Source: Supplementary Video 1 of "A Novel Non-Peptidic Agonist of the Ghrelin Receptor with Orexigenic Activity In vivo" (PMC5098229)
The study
The authors made a set of small synthetic molecules, 2-pyrones and 2-pyridones, and tested whether they act on the ghrelin receptor (GHS-R1a), using cultured cells and feeding tests in mice. One of them, pyridone 8, was chosen for detailed tests.

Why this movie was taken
It belongs to the live confocal calcium imaging. Cultured cells were loaded with Fluo-4 AM (green, brighter when intracellular calcium rises) and imaged before and after a compound was added to the dish. The caption gives neither cell line nor compound. The cells are probably mHypoE-N38, an embryonic mouse hypothalamic neuronal line with its own GHS-R1a, but could be human HEK293a cells expressing EGFP-tagged GHS-R1a, whose tag is also green. The compound is either pyridone 8 or MK-0677, a reference ligand of the receptor. One field, one green channel. The methods give about 1 min of baseline (10-s intervals) and 2 min with compound (1-s intervals), but 260 frames do not fit this simply, so frame timing is unsure. Scale bar 20 µm.

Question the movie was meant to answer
Does the intracellular calcium signal change when the compound is added, and if so in which cells, when and for how long?

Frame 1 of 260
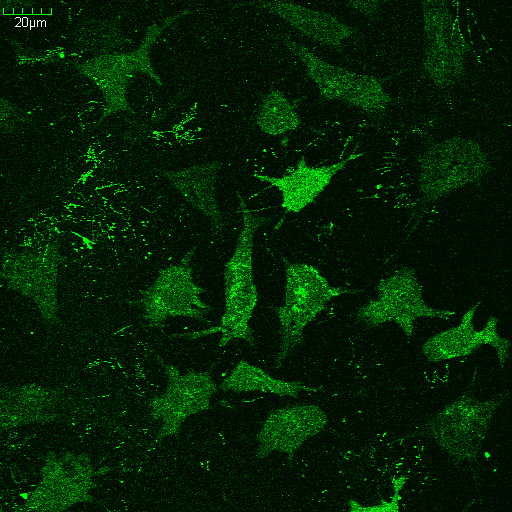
These cells are probably hypothalamic neuron-line cells at rest, holding cytosolic calcium low, typically near 100 nM, by pumping it into the endoplasmic reticulum and out across the plasma membrane. If they carry GHS-R1a, an agonist should engage Gq/11, and phospholipase C would then make IP3, which opens ER calcium channels. Fluo-4 would report the release as a rapid brightening, followed by decay as pumps and receptor desensitisation take over, or by a plateau if calcium entry sustains it. The experiment asks whether the added compound starts this sequence, and in which cells.

Most cells now show dim, diffuse Fluo-4 through soma and processes, consistent with baseline calcium. Their angular or spindle bodies with tapering processes, and the lack of a sharp membrane outline, favour mHypoE-N38 over HEK cells carrying a tagged receptor, without proving it. One compact, branched cell above the centre is much brighter, as is another cut off by the lower edge. They may have higher calcium, but Fluo-4 is a single-wavelength dye, so more dye or a thicker cell would look the same; only change over time will separate these. The bright threads and specks between cells are probably retraction fibres or membrane remnants holding dye, so their brightness should not be read as signalling.

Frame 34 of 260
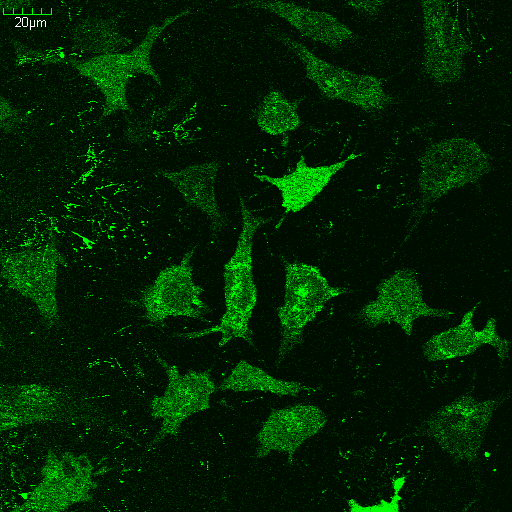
The cells are still holding cytosolic calcium near its resting level: no cell shows the steep Fluo-4 rise that IP3-driven release from the ER would give. Many somata look slightly brighter and more textured than at the start, but the signal dipped partway through before recovering, and the gain is shared weakly by almost every cell.

A small focus shift explains this better than signalling: the fine fibres on the substrate around the bright branched cell and near the upper right have faded, while rounded, probably nuclear, outlines now show inside several somata. The optical section has probably moved up from the glass into thicker cytoplasm, though a small calcium rise cannot be excluded. Cell outlines briefly became jagged midway, suggesting the dish was disturbed, perhaps by pipetting; if that was compound addition, no clear response has followed yet.

The two brightest cells have stayed bright throughout, which argues against a brief calcium spike but still fits heavy dye loading or sustained high calcium.

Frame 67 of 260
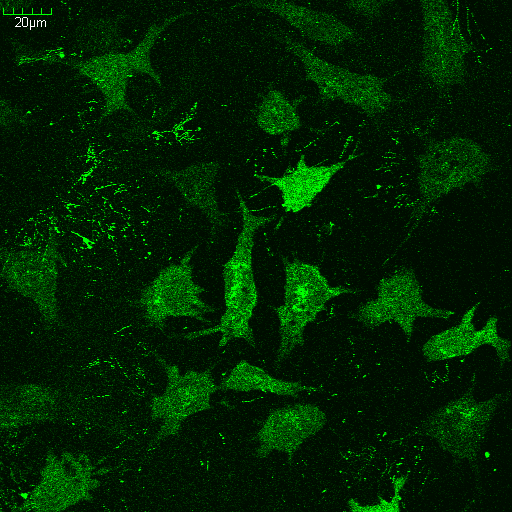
The cells are still at resting calcium. No soma brightens steeply, no wave crosses a cell or passes to its neighbours, and the small Fluo-4 differences between cells come on gradually, without the fast onset expected of IP3-driven ER release.

The pattern supports the earlier focus explanation, now running in reverse: the substrate fibres around the bright branched cell and near the upper right have returned, while several somata, especially along the left side, look dimmer and the nuclear outlines have softened. The section has probably settled back toward the glass. The branched cell at the right edge looks somewhat brighter and more even, but that could also come from sampling beneath its nucleus.

The bright branched cell holds its signal, so heavy dye loading or steadily raised calcium both remain possible. If the earlier disturbance was compound addition, no delayed response has followed; more probably this is still baseline.

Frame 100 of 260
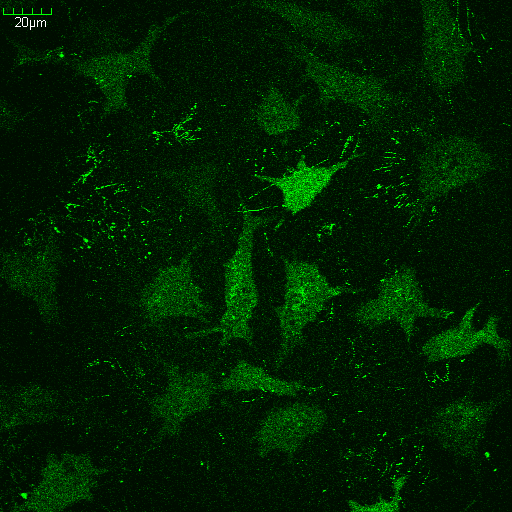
The cells still show no calcium release: instead of brightening, nearly every soma loses Fluo-4 signal gradually and together, with a brief partial recovery midway. Calcium clearance after a response would need a preceding rise, and none was seen. A shared fall below resting calcium is possible but unlikely, because unstimulated cells already keep calcium low and would have to extrude it in step.

The substrate fibres argue for a focus change. Those just right of the bright branched cell brighten by about a third as somata dim, while those on the left fade by a third or more. Fine processes, such as the upper tip of the central spindle cell, fade too. The section has probably sunk toward the glass at a slight tilt, reaching the substrate under the right-hand cells and already passing below it on the left. Bleaching or dye leakage may contribute, but neither would brighten fibres on one side.

The bright branched cell now dims with its neighbours yet remains the brightest whole cell, which fits heavy dye loading somewhat better than independent calcium signalling. This sloping baseline means that only an abrupt rise against it would be convincing.

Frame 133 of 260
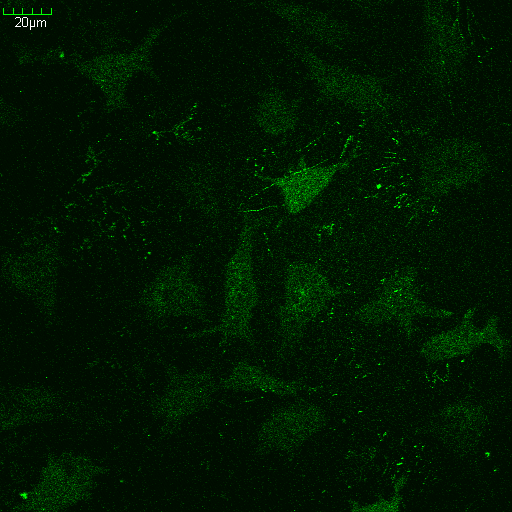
The cells still show no calcium release. Fluo-4 falls across the field with only brief upticks shared by every cell, no wave and no lone responder, and somata that were clear at the start of the interval are now faint. Extrusion after a response would need a preceding peak, and independent cells would rarely clear calcium in such close step.

Falling basal calcium is still possible: in other cells GHS-R1a signals through Gq and phospholipase C without ligand, and an inverse agonist reverses this [PMC3665924]. However, the cell-free fibres also fade, and very unequally. Those on the left lose about two thirds of their signal, while those just right of the bright branched cell are still about as bright as when the movie began. Bleaching under an even scan would not spare one side, so it probably contributes little. The tilted section has more likely kept sinking, passing below the substrate on the left first and leaving the cell bodies above it.

The bright branched cell fades with the others, again favouring heavy dye loading. The reduced signal does not prevent detection: a strong release should still stand out.

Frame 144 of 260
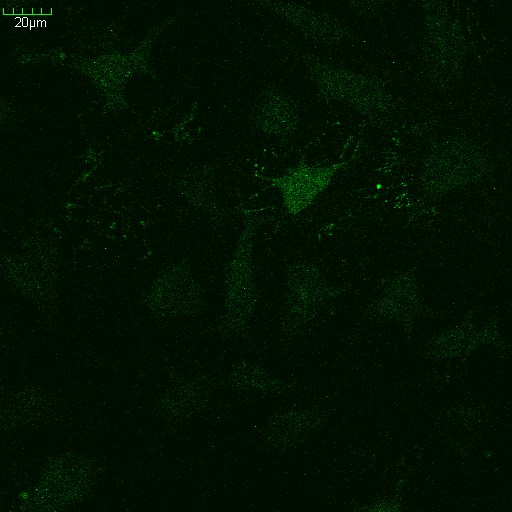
The cells still release no detectable calcium. After a short steady stretch Fluo-4 slides down again, in somata and fibres alike, then drops abruptly in the last frame, too fast for bleaching and with no preceding peak to recover from.

The final loss looks uneven: cells from the spindle's level down to the lower edge lose about half their remaining signal, while the triangular cell, the bright branched cell and fibres beside it barely change. This is probably not a difference between cells. A scanning confocal records a frame line by line, and the loss begins partway through the scan, so the spared cells had simply been recorded before it happened. Fibres near the lower edge vanish with their neighbouring somata, and remnants without ER or receptors could not clear calcium with the cells.

A sudden mechanical shift that moved the section away from the cells, or an abrupt loss of detection, fits best. Horizontal streaking across somata a few frames earlier also suggests disturbance of the dish, possibly compound addition. If so, any receptor response should follow soon, but a rise shared by cells and fibres would only mean that focus had returned.

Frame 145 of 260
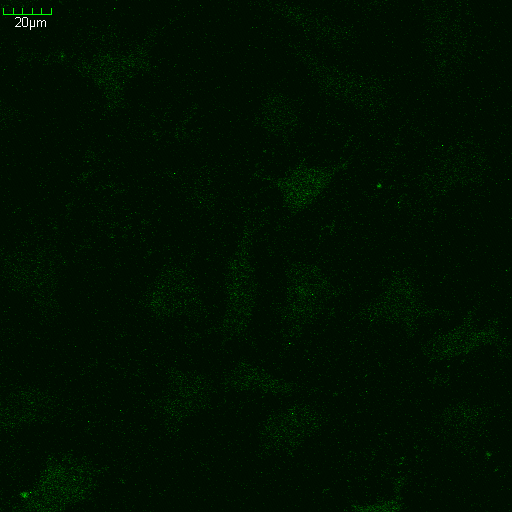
The cells give no sign of calcium release in this single step, and the field-wide drop in Fluo-4 now shows its full extent. Cells recorded before the drop in the previous frame, such as the triangular cell and the bright branched cell, lose about half or more of their signal. Those already recorded after it, including the small tapered cell and the cells along the lower edge, stay level or gain slightly. The fine fibres around the bright branched cell lose about four fifths. Cells cannot plausibly clear calcium in scan order, or together with cell-free remnants, so falling cytosolic calcium is an unlikely cause.

The cells hold their positions and shapes, which argues against detachment or rupture. Because somata and fibres both dim, the section has more likely moved away from the cells, perhaps further below the substrate, than up into the cell bodies, which should have brightened somata. Reduced detection could give the same result. Compound addition could have caused the disturbance, but this is not shown.

If compound has just arrived, receptor-driven release should appear as brightening of somata beyond any refocusing of fibres.

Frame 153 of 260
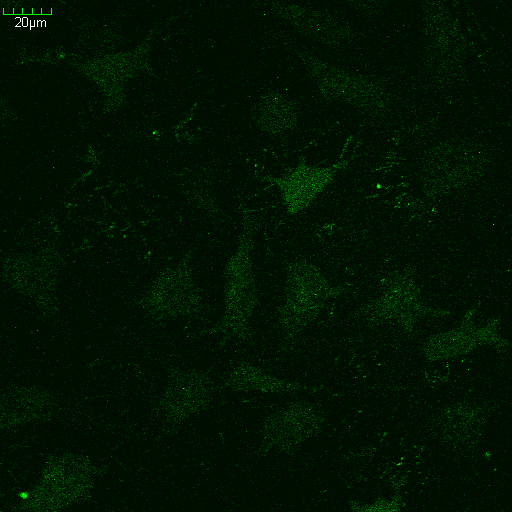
The cells regain Fluo-4 signal over this interval, but this is probably not calcium release. The cell-free fibres around the bright branched cell and to its left recover proportionally more than the somata, and they rise together before the gain slows. Nearly every cell takes part, with no wave and no responder standing out from its neighbours. Somata end close to the level they held just before the drop, rather than above it. Membrane remnants without ER or receptor signalling could not mount such a response, so the section has most likely returned toward the glass, perhaps with some change in detection as well. Horizontal streaking early in the recovery shows that the dish or scan was disturbed again.

The quick return also means that the preceding drop was not permanent dye loss, bleaching or cell damage: the cells keep their shapes and processes. A small, shared calcium rise could still be hidden within the refocusing. If compound has been added, a genuine response should now lift the somata while the fibres stay steady.

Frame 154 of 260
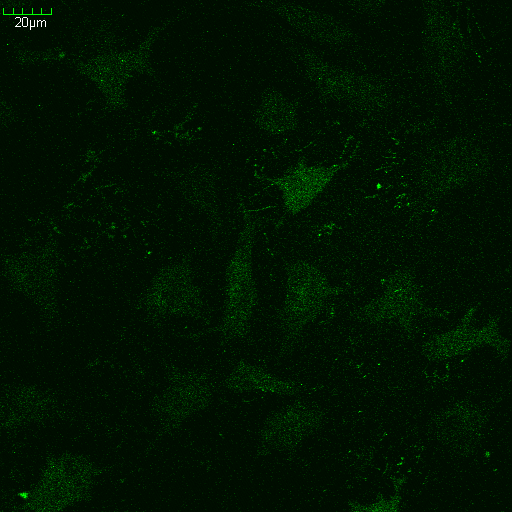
The cells still show no calcium release. In this single step somata gain at most about a tenth in Fluo-4 signal, within the fluctuations already seen, and no wave or isolated responder appears. The change is the opposite of the pattern set out for a response: cell-free fibres gain more than the cells, those around the bright branched cell by about a third. A thread between that cell and the upper tip of the spindle cell becomes distinct.

The section has probably moved a little closer to the substrate plane, where the fibres lie, rather than deeper into cytoplasm. One step is too short to exclude a delayed response, and whether compound is present remains unknown. So far, the cells behave as if IP3-driven ER release has not been triggered.

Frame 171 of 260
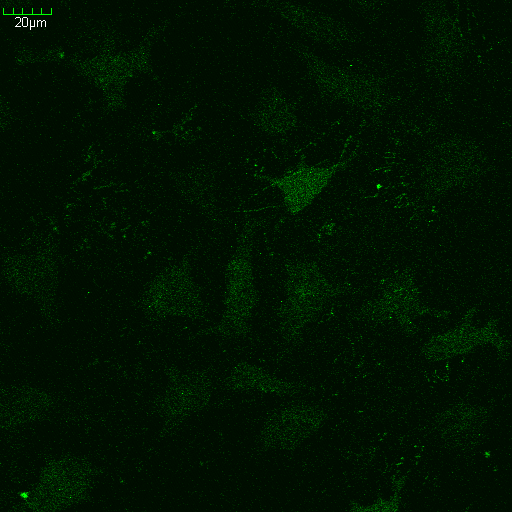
The cells are still holding calcium near rest, with no sign of release from the ER. Fluo-4 signal wavers slightly, lifts a little late in the interval, then falls just below where it began. Bright and dim somata and the cell-free fibres all share the late lift, and it fades without a plateau, so it does not meet the test of somata rising while fibres stay steady. Small focus or detection fluctuations explain it better than a receptor response.

The final dimming is clearest in the two somata to the right of the spindle cell and in the spindle's upper process, while threads beside the bright branched cell persist. The section has probably stayed close to the glass.

In other cells, Gq-driven release usually starts within seconds to tens of seconds. If compound arrived at the earlier disturbance and frames are about 1 s apart, a prompt response is becoming less likely, though slow mixing or later addition remains possible.

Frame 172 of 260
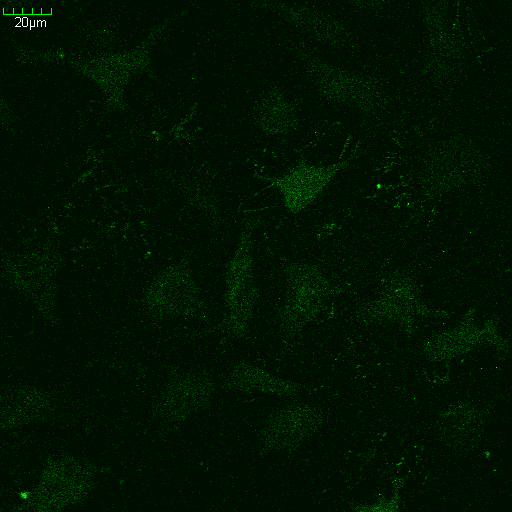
The cells still release no detectable calcium: across this single step no soma brightens beyond frame-to-frame noise. Fluo-4 falls slightly in nearly all of them, most clearly in the bright branched cell and the branched cell at the right edge. A real fall in calcium would need extrusion with no preceding peak, and so many cells doing it within one frame is unlikely.

The cell-free structures argue for a cause outside the cells. A second thread left of the bright branched cell and the strand beside the bright speck to its right become more distinct, but the fibres as a group dim by about a tenth to a fifth, as much as the somata. The section has probably slipped slightly away from cells and fibres together, or detection has dipped. The cells keep their shape and place, so nothing suggests damage. One step cannot tell whether compound is present, and a later response remains possible.

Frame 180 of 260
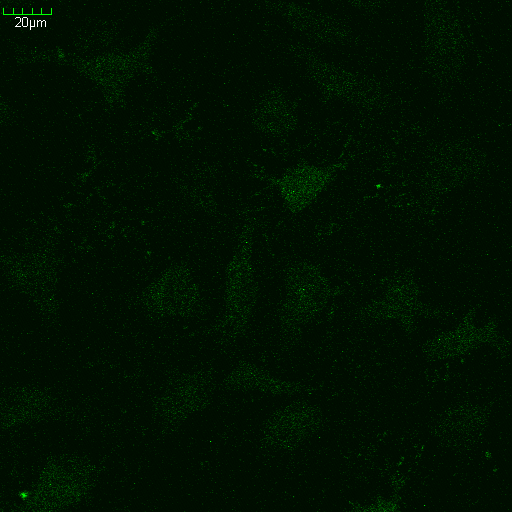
The cells still release no detectable calcium: no soma brightens, and no wave or lone responder appears. Fluo-4 instead slips slowly and steadily across the field, by about a third in most somata.

The cell-free threads left of the bright branched cell and to its right fade throughout, by nearly half, and are blurred by the end. Remnants without ER should not lose signal through receptor signalling, so this is not calcium clearance. A section rising into the cell bodies should brighten the somata as the threads blur; here both dim, so the section has more likely continued to sink below the cells. Bleaching may add a little, but the steep changes in focus already seen make its share hard to judge.

The cells keep their outlines and positions, and nothing yet shows compound arriving. If the section now moves back up, brightening of cell bodies alone would be weak evidence of calcium release, because thicker cytoplasm would then be sampled. A convincing response would be steep and differ between cells.

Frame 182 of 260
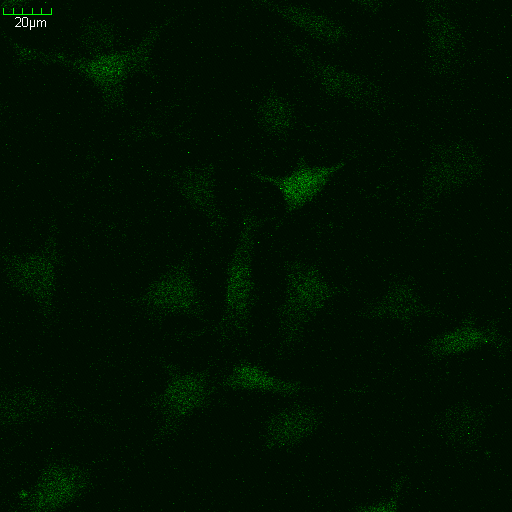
The cells brighten unevenly within one frame, but most of this probably reflects a higher optical section rather than calcium release. As somata gain Fluo-4 signal, the substrate threads and bright specks nearly vanish. The bright branched cell, the triangular cell at the upper left and the small tapered cell below the spindle brighten most, and a faint soma up and left of the spindle becomes clear. The star-shaped cell further right dims and several flat-looking cells hold level, as expected if flatter cells contribute less at this height.

In the second frame most cells hold their gain, but those near the lower edge, which had brightened or held with the rest, lose a quarter or so. They are recorded last in each frame, so focus probably shifted again late in the scan. There is no wave. IP3-driven release in some cells could add to the rise, but would not remove cell-free fibres. The abrupt jump suggests another disturbance, possibly compound addition.

My last test was too loose: steep, cell-to-cell differences can also come from cell height. A convincing response must now develop while the section stays steady.

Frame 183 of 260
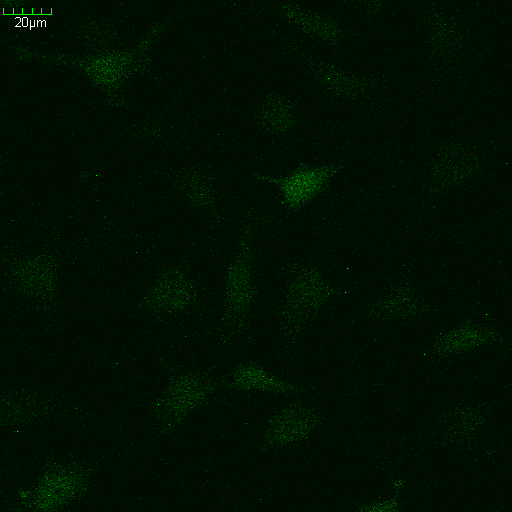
The cells still show no calcium release. Fluo-4 signal falls in nearly every soma within a single frame, so the last brightening does not develop into the sustained plateau that calcium entry would support. The bright branched cell, the spindle cell and its flanking neighbours, and the small tapered cell below all dim together. Extrusion after a brief spike is conceivable, but pumps usually need seconds to clear calcium, and would be expected to act first on responders rather than on cells that had never brightened.

Loss of thin structures points to another jump in focus. The bright branched cell's right-hand process shortens, the faint strand at the spindle's base disappears, and the substrate threads stay absent, while somata persist as softer outlines. The section has probably risen further, though reduced detection could contribute. The cells keep their positions and shapes, so detachment or rupture is unlikely. With this much signal lost, a small response could now be missed.

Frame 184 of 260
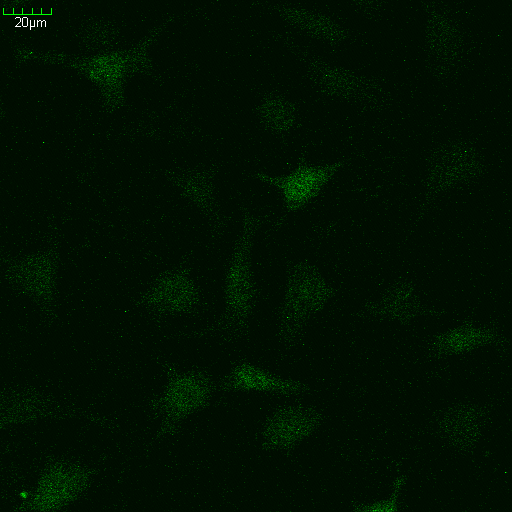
The cells regain a little Fluo-4 signal in this step, but probably not through calcium release. The gain is modest and shared by most somata, including the small tapered cell, its two lower neighbours, and the spindle cell and its flanking cells. IP3-driven release would more likely begin in some cells before others and climb steeply.

Thin structures return with the somata: the spindle's upper process and the faint strand at its base reappear, the right-hand process of the bright branched cell lengthens, and the speck beside the lower-left cell sharpens. The section has probably dropped part of the way back, although most substrate threads are still missing, so it remains above the glass.

The quick, partial reversal argues against dye loss or cell damage as the cause of the preceding fall. The start of a weak, shared calcium rise cannot be excluded; it would have to keep growing in the somata without further sharpening of fine processes.

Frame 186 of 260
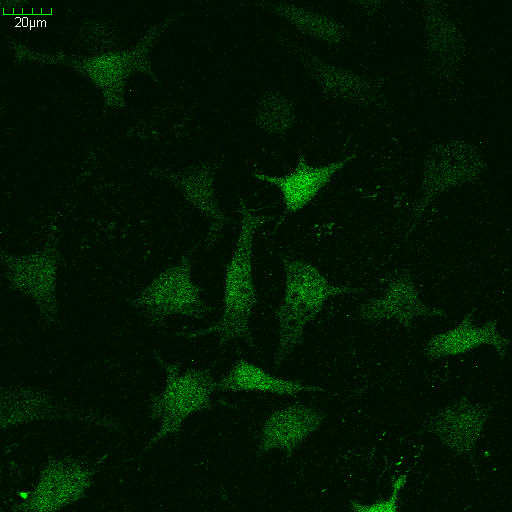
The cells brighten strongly over two frames, and much of the gain fits the optical section dropping back toward the glass, although a calcium rise may already be adding to it. Somata and their processes gain Fluo-4 signal first, while most cell-free threads are still missing. In the second, larger step, threads and specks reappear beside the bright branched cell and near the lower edge. A section descending through cell bodies to the substrate would produce this order.

Focus may not explain all of it. The returning threads are at most about twice as bright as before the section jumped, whereas most somata are now about three to seven times brighter than then, the small tapered cell most. Cells near the upper edge gain least in the second step, probably because they were recorded before it took hold partway through the scan.

The spindle regains its basal branch and its right-hand neighbour a thin side process, so my test of growth without sharper processes is not met. Small dark spots, probably dye-excluding vacuoles or organelles, can again be made out in both, as faintly earlier. With focus returning, further brightening of somata against steady threads would be informative. Cell shapes and contacts appear intact.

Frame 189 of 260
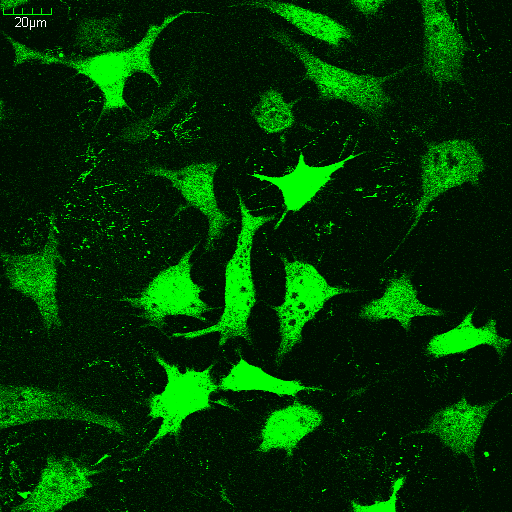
The cells have probably begun a genuine cytosolic calcium rise, the first convincing one so far. Nearly every soma brightens steeply over three frames to well above any level it held at baseline, and many approach saturation. Threads and specks brighten too, including the cluster below the bright branched cell, so refocusing contributes at first. But those threads end no brighter than at baseline, and in the last step they fade slightly while most somata keep climbing. That meets the test of somata rising without their remnants.

The small tapered cell and its lower-left neighbour appear to lead and the triangular cell to follow, but the triangular cell is recorded earlier in each frame, so about a frame of this delay is expected. Cells at the left edge lag neighbours recorded at the same time; fibres there also return late, so focus may explain part of that lag.

IP3-driven ER release through GHS-R1a would fit if agonist has just arrived, but the channel shows neither compound nor calcium source. Sharper dye-excluding vacuoles in the spindle cell and its right neighbour fit bright dye filling the cytosol. Whether the rise lasts will be informative.

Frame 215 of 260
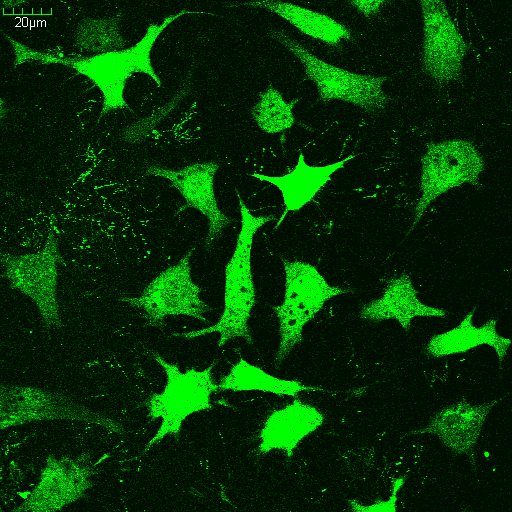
The cells complete the calcium rise and then diverge, which strengthens the case for a genuine response. The lagging left-edge cells catch up first, and the left neighbour of the spindle reaches near saturation. Threads beside the bright branched cell fade during this catch-up and partly return in one step, so focus inflates the top of the peak. Within about ten frames these cells fall back, then level off, as expected when SERCA and plasma-membrane pumps clear released calcium while IP3 production wanes.

Other cells hold the signal. The small tapered cell and its lower-left neighbour stay near saturation, so any partial decline there would be hidden. The rounded cell below them dips, then brightens again to saturation, with a weaker recovery in the spindle. The small rounded cell above the bright branched cell falls after the first peak, then rises again over about three frames near the end, while its neighbours and the threads stay level. Renewed ER release or calcium entry could do this; unequal receptor number or pump capacity could explain the other differences.

For the last fifteen frames or so threads everywhere are nearly steady, so focus or bleaching cannot explain the divergence. Agonist action through GHS-R1a fits, but without a control a mechanical response to compound addition remains possible.

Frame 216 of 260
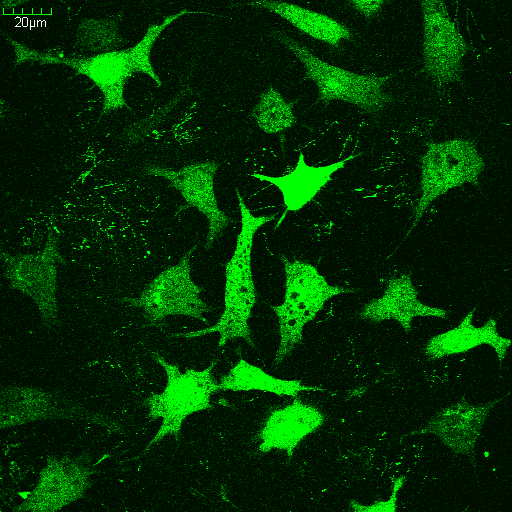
The cells probably do not clear calcium abruptly here; most of the one-frame Fluo-4 loss fits the optical section sinking toward the glass. Nearly every soma dims together, including the triangular cell, the left-edge cells that had already fallen back, and the small tapered cell and its lower-left neighbour, which drop partly out of saturation. SERCA and plasma-membrane pumps would be unlikely to act in such close step across cells at different stages of recovery. Cell-free threads meanwhile sharpen around and to the right of the bright branched cell, while those on the left fade with the left-edge somata, the pattern of a tilted section seen during the baseline.

The small rounded cell loses nearly a third, more than the cells near it, so the end of its own brief rise may add to the shared loss. The different time courses before this step, when threads were steady, remain better evidence for a calcium response. The spindle, the rounded cell below and the bright branched cell stay strongly fluorescent, so calcium probably remains raised in some cells, although clipping still hides the bright branched cell's true course.

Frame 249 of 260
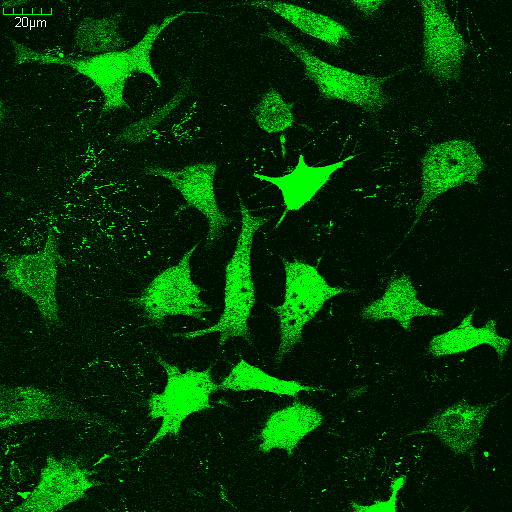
The cells now signal independently, the best evidence so far for real calcium release. First most somata, the spindle included, brighten together over about three frames as threads right of the bright branched cell soften, so the section has lifted back and this part is focus. Then the small rounded cell above the bright branched cell, which had risen briefly before, flares nearly to saturation within about four frames and fades over some fifteen, close to where it began. Nearby threads and neighbouring somata barely change as it flares, so focus cannot explain it. Release from ER stores, perhaps through IP3 receptors, followed by pump clearance fits this shape, though brief calcium entry would too. Its lower process stays brighter than before, perhaps from slower clearance.

The spindle afterwards declines slowly below its starting level while its right neighbour holds steady. Its left neighbour brightens over the ten or so frames after the flare starts and keeps part of the gain, and a left-edge cell rises briefly and falls. This staggering, without a visible wave, suggests repeated or delayed release in individual cells, as lingering agonist could produce. No such flare was seen in the baseline, but spontaneous activity is not excluded. Several cells remain bright, so the response is not over everywhere.

